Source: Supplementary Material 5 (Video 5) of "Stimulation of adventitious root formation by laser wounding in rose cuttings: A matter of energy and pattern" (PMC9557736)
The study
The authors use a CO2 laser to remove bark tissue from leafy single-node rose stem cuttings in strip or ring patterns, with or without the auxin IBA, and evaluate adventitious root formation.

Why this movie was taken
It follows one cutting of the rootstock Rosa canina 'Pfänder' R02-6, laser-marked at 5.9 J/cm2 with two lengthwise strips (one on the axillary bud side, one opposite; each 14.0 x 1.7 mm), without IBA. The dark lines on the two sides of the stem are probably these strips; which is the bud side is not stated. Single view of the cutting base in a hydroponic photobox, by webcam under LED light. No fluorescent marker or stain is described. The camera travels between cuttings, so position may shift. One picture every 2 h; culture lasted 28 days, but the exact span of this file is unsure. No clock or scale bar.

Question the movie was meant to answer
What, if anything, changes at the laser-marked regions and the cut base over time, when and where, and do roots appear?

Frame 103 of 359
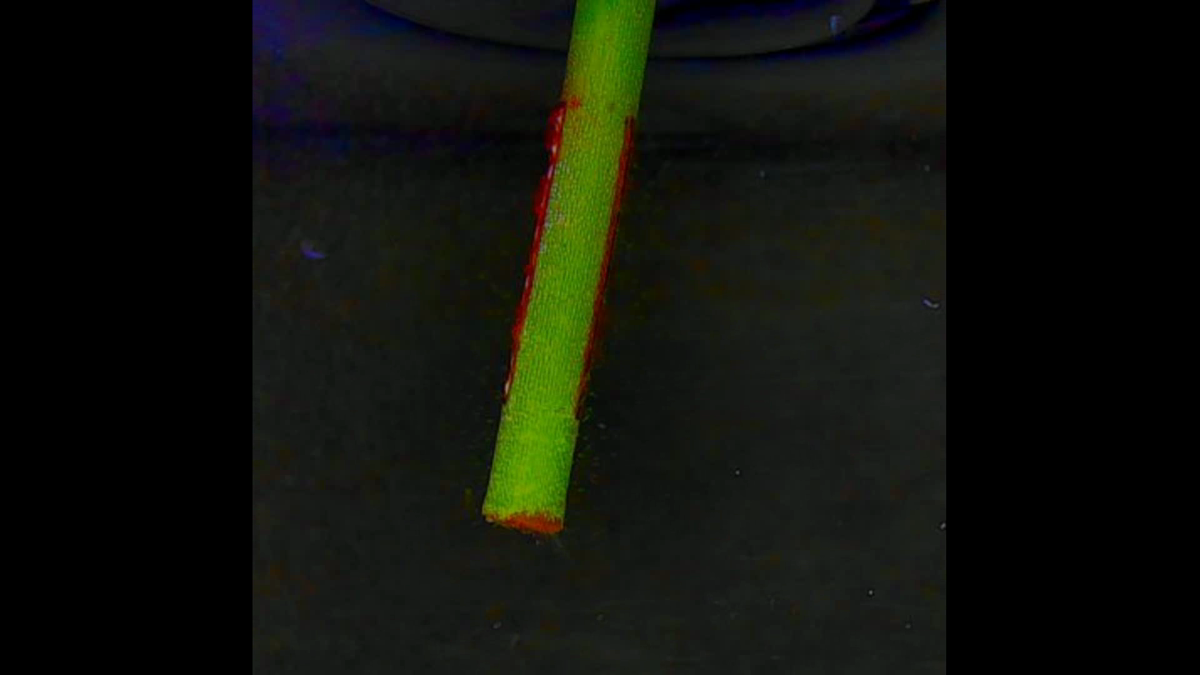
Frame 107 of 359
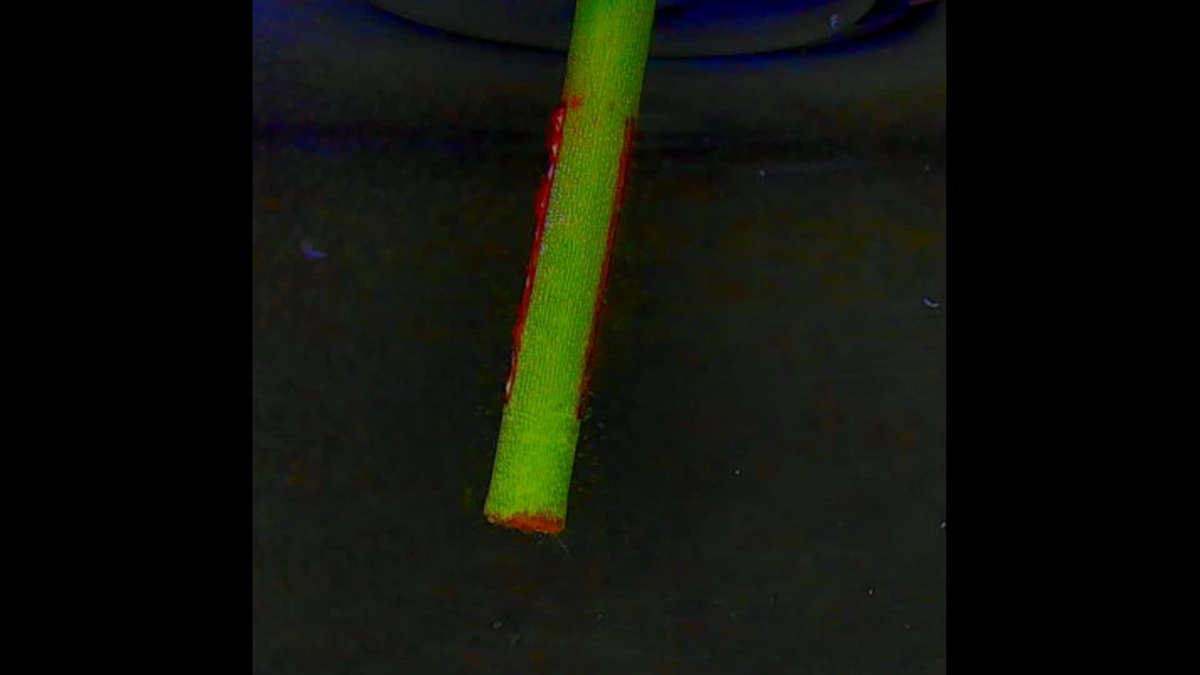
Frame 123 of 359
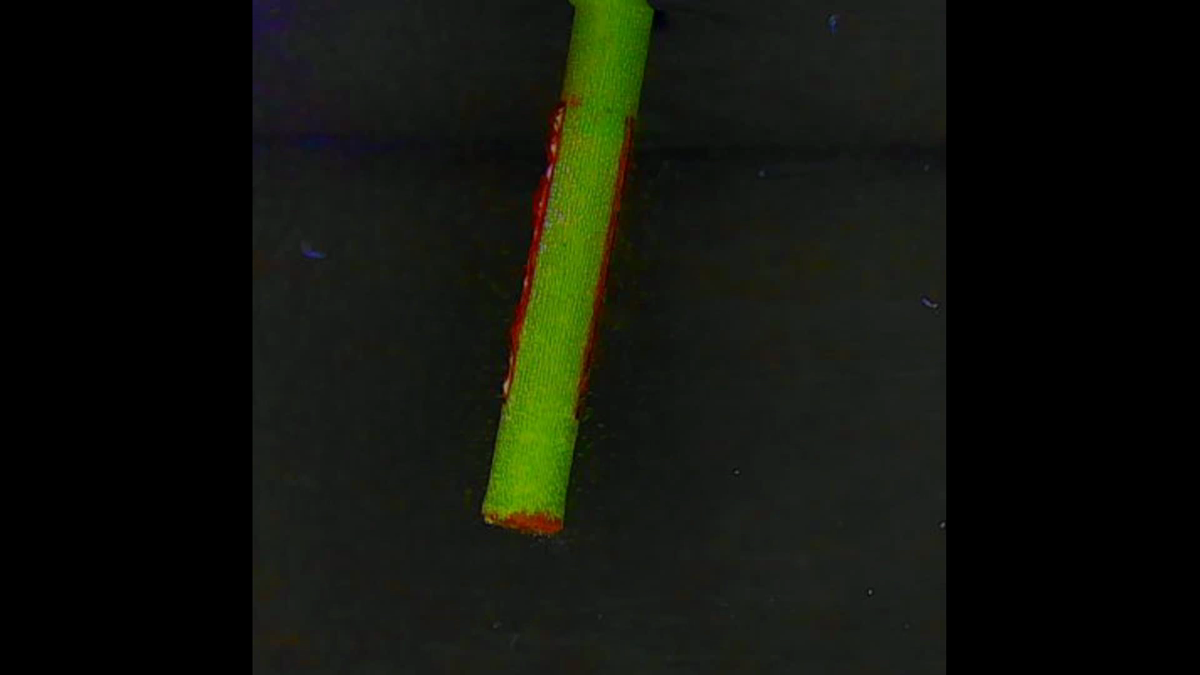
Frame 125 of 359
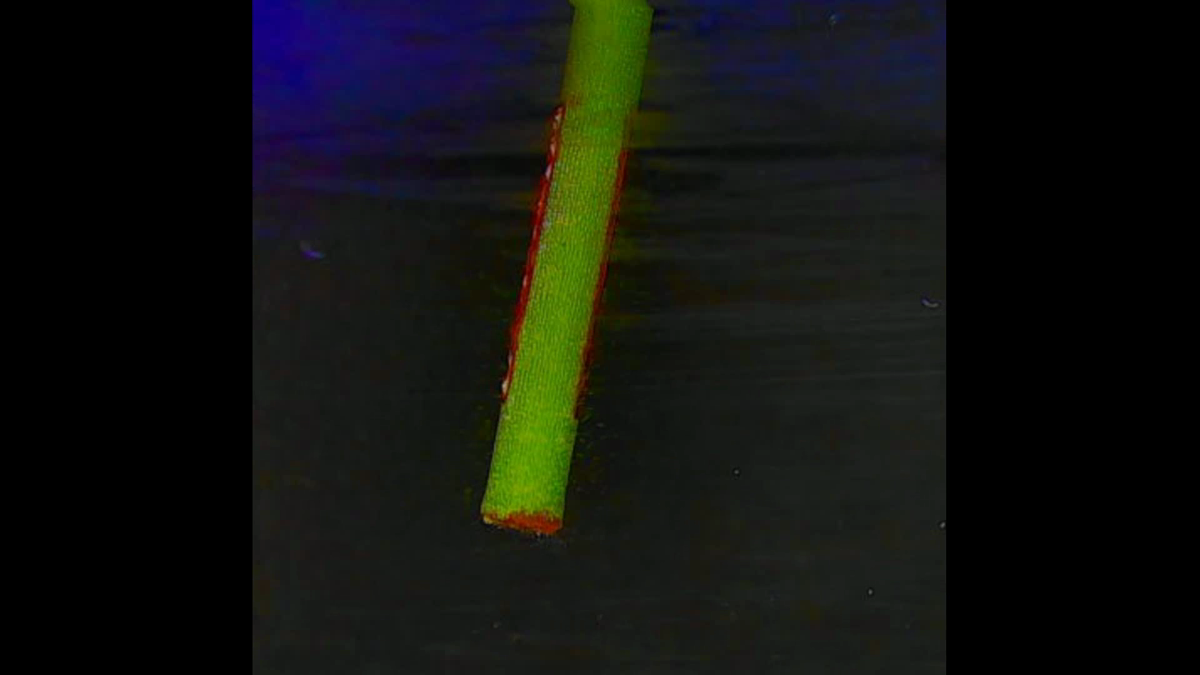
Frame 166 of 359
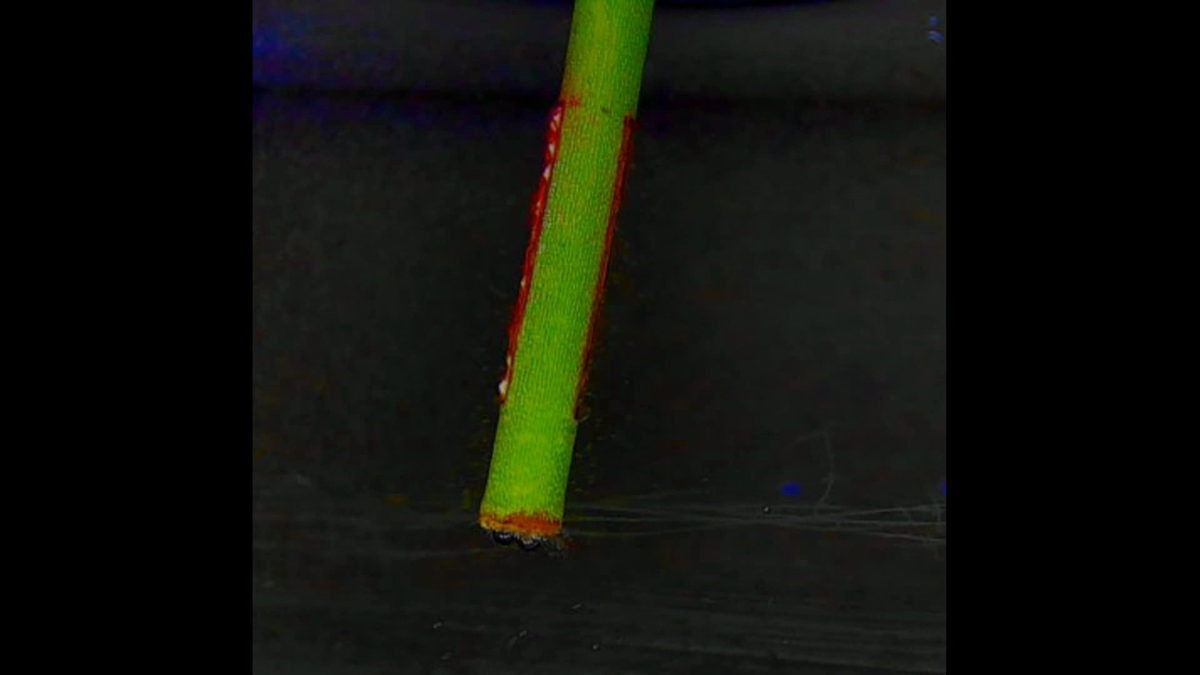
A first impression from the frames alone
The two regenerating wounds lie on the same flank of the stem. Seen: the pale strip spots and knob, and the bead that becomes the cream ledge, are on one flank; the opposite strip and the rim half below it stay thin or browned. The bead appears soon after the strip's pale flecks. Known: vascular supply in stems is often sectorial, and in this rootstock auxin stays higher on the bud side (PMC11682910). Inference: one longitudinal sector, perhaps below the bud or leaf trace, may be more competent at two separate wounds, so a strip-only cause such as uneven laser depth would not fully explain the pattern. The camera may see this flank better.

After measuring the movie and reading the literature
Two rose-cutting wounds healed on one side
In one rose cutting the laser strip and the cut base both made pale healing tissue on the same side, but none of three sister movies repeats the match clearly, and the other side of the base was already brown in the first picture.

The cause proposed by the first reader, one more competent longitudinal sector, could not be tested: the bud is not visible, there is one cutting and one camera azimuth, and 0 of 3 sister movies give a clean repeat. What is seen is narrower.

In 1 of 1 cutting, the strip on the left flank swells, reddens and grows pale nodules, including a white knob at its lower end. The left corner of the cut rim then grows a pale bead that widens into a yellow-orange ledge. The right strip also thickens, but less: 4.4 against 11.6 pixels per row at the end, with no pale pixels. Strip flecks are visible by frames 77-93 and the rim bead by about 110-123, so the order holds but the rim was dated early. The cream area is a poor growth measure, because it moves with bubbles and exposure.

Several results speak against a sector. The right rim third already had 414 brown/orange pixels against 35 on the left at the start, and by the end total non-green area was nearly equal, 808 against 745. In Video 6 rim callus is strongly right-sided while the first pale flecks lie on the left strip. In Video 7 the left strip dominates the view but both rim halves end equal. In Video 8 both strips respond and the rim makes no clear callus. Some details speak for it: right-strip lobes in Video 6, and first roots on the left in Video 7. Those movies differ in IBA or genotype, so they weaken the idea without refuting it. Two independent sides match half the time. Browning is not a full explanation either, since in Video 6 the browned corner made most callus.

Viewing error is unlikely to explain the strip difference. The late bend near the top behaves like a reflection at the falling water surface, moving from row 29 to 77, and shows the left strip thicker in 7 of 7 frames. It is still the same face.

The source paper reports callus at the wounds and no roots in this cutting, and elsewhere that roots gather below the bud. Its depth curve for this clone makes unequal tissue exposure plausible. The nearest paper, PMC11682910, links root position to leaf-bud vascular connection. What remains new is the agreement of strip and rim callus in one cutting: a modest, ambiguous case. My searches covered mainly titles and abstracts.

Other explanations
(1) Bud/leaf-side sector (about 30%). For: roots favour the bud side in this paper; IAA stayed higher on the leaf-bud side in the 2024 study; Video 7 first roots and larger visible strip share the left. Against or missing: bud side unknown here; 1 cutting; 0 of 3 clean repeats. (2) Viewing bias alone (about 10%). Against: both strips visible early, no rotation seen; and the late 'bent stem' above the kink behaves like a water-surface reflection: the kink moves steadily from row 29 (frame 287) to 77 (frame 343) and is gone at 348, with the strip tops and red streak repeated upside down. In that second elevation the left strip is again thicker in 7 of 7 frames (e.g. 15.7 vs 4.2 px per row at 338). For: it is the same azimuth, so hidden callus remains possible; in Video 7 changing view greatly altered strip size. (3) Colour artefact: excluded as whole cause by bead and knob shape, but makes cream areas unreliable. (4) Light or tilt on one flank: not testable.

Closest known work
Nearest: PMC11682910 (opened): R. canina 'Pfänder', strip on leaf-bud or opposite side; IAA higher on the leaf-bud side from day 2, roots tend to that side regardless of treatment, and the authors link root position to the vascular connection between leaf-bud and basal wound. Same: the sector idea in this rootstock. Differs: roots, not paired strip and rim callus. PMC9557736 (source, opened): bud-side bias for roots and for the effect of a bud-side strip; callus not scored by flank. PMC8421306 (nodal position), PMC11350080 (rose rooting anatomy), PMC3744479 (auxin routes in Populus): search openings only, not opened. Left as new: only the within-cutting agreement of strip and rim callus, in 1 cutting.

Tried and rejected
Locating the bud from the late upper 'kink': rejected, because it behaves like a water-surface reflection, not a node. Cream-pixel area as growth: rejected, it follows bubbles and exposure. Days from frame number: rejected, 105 of 359 frames are repeats. Strip-threshold artefact: rejected, late L>R in 9 of 9 settings. Comparing left and right strip size in Videos 6 and 7: limited, as one strip faces the camera more.

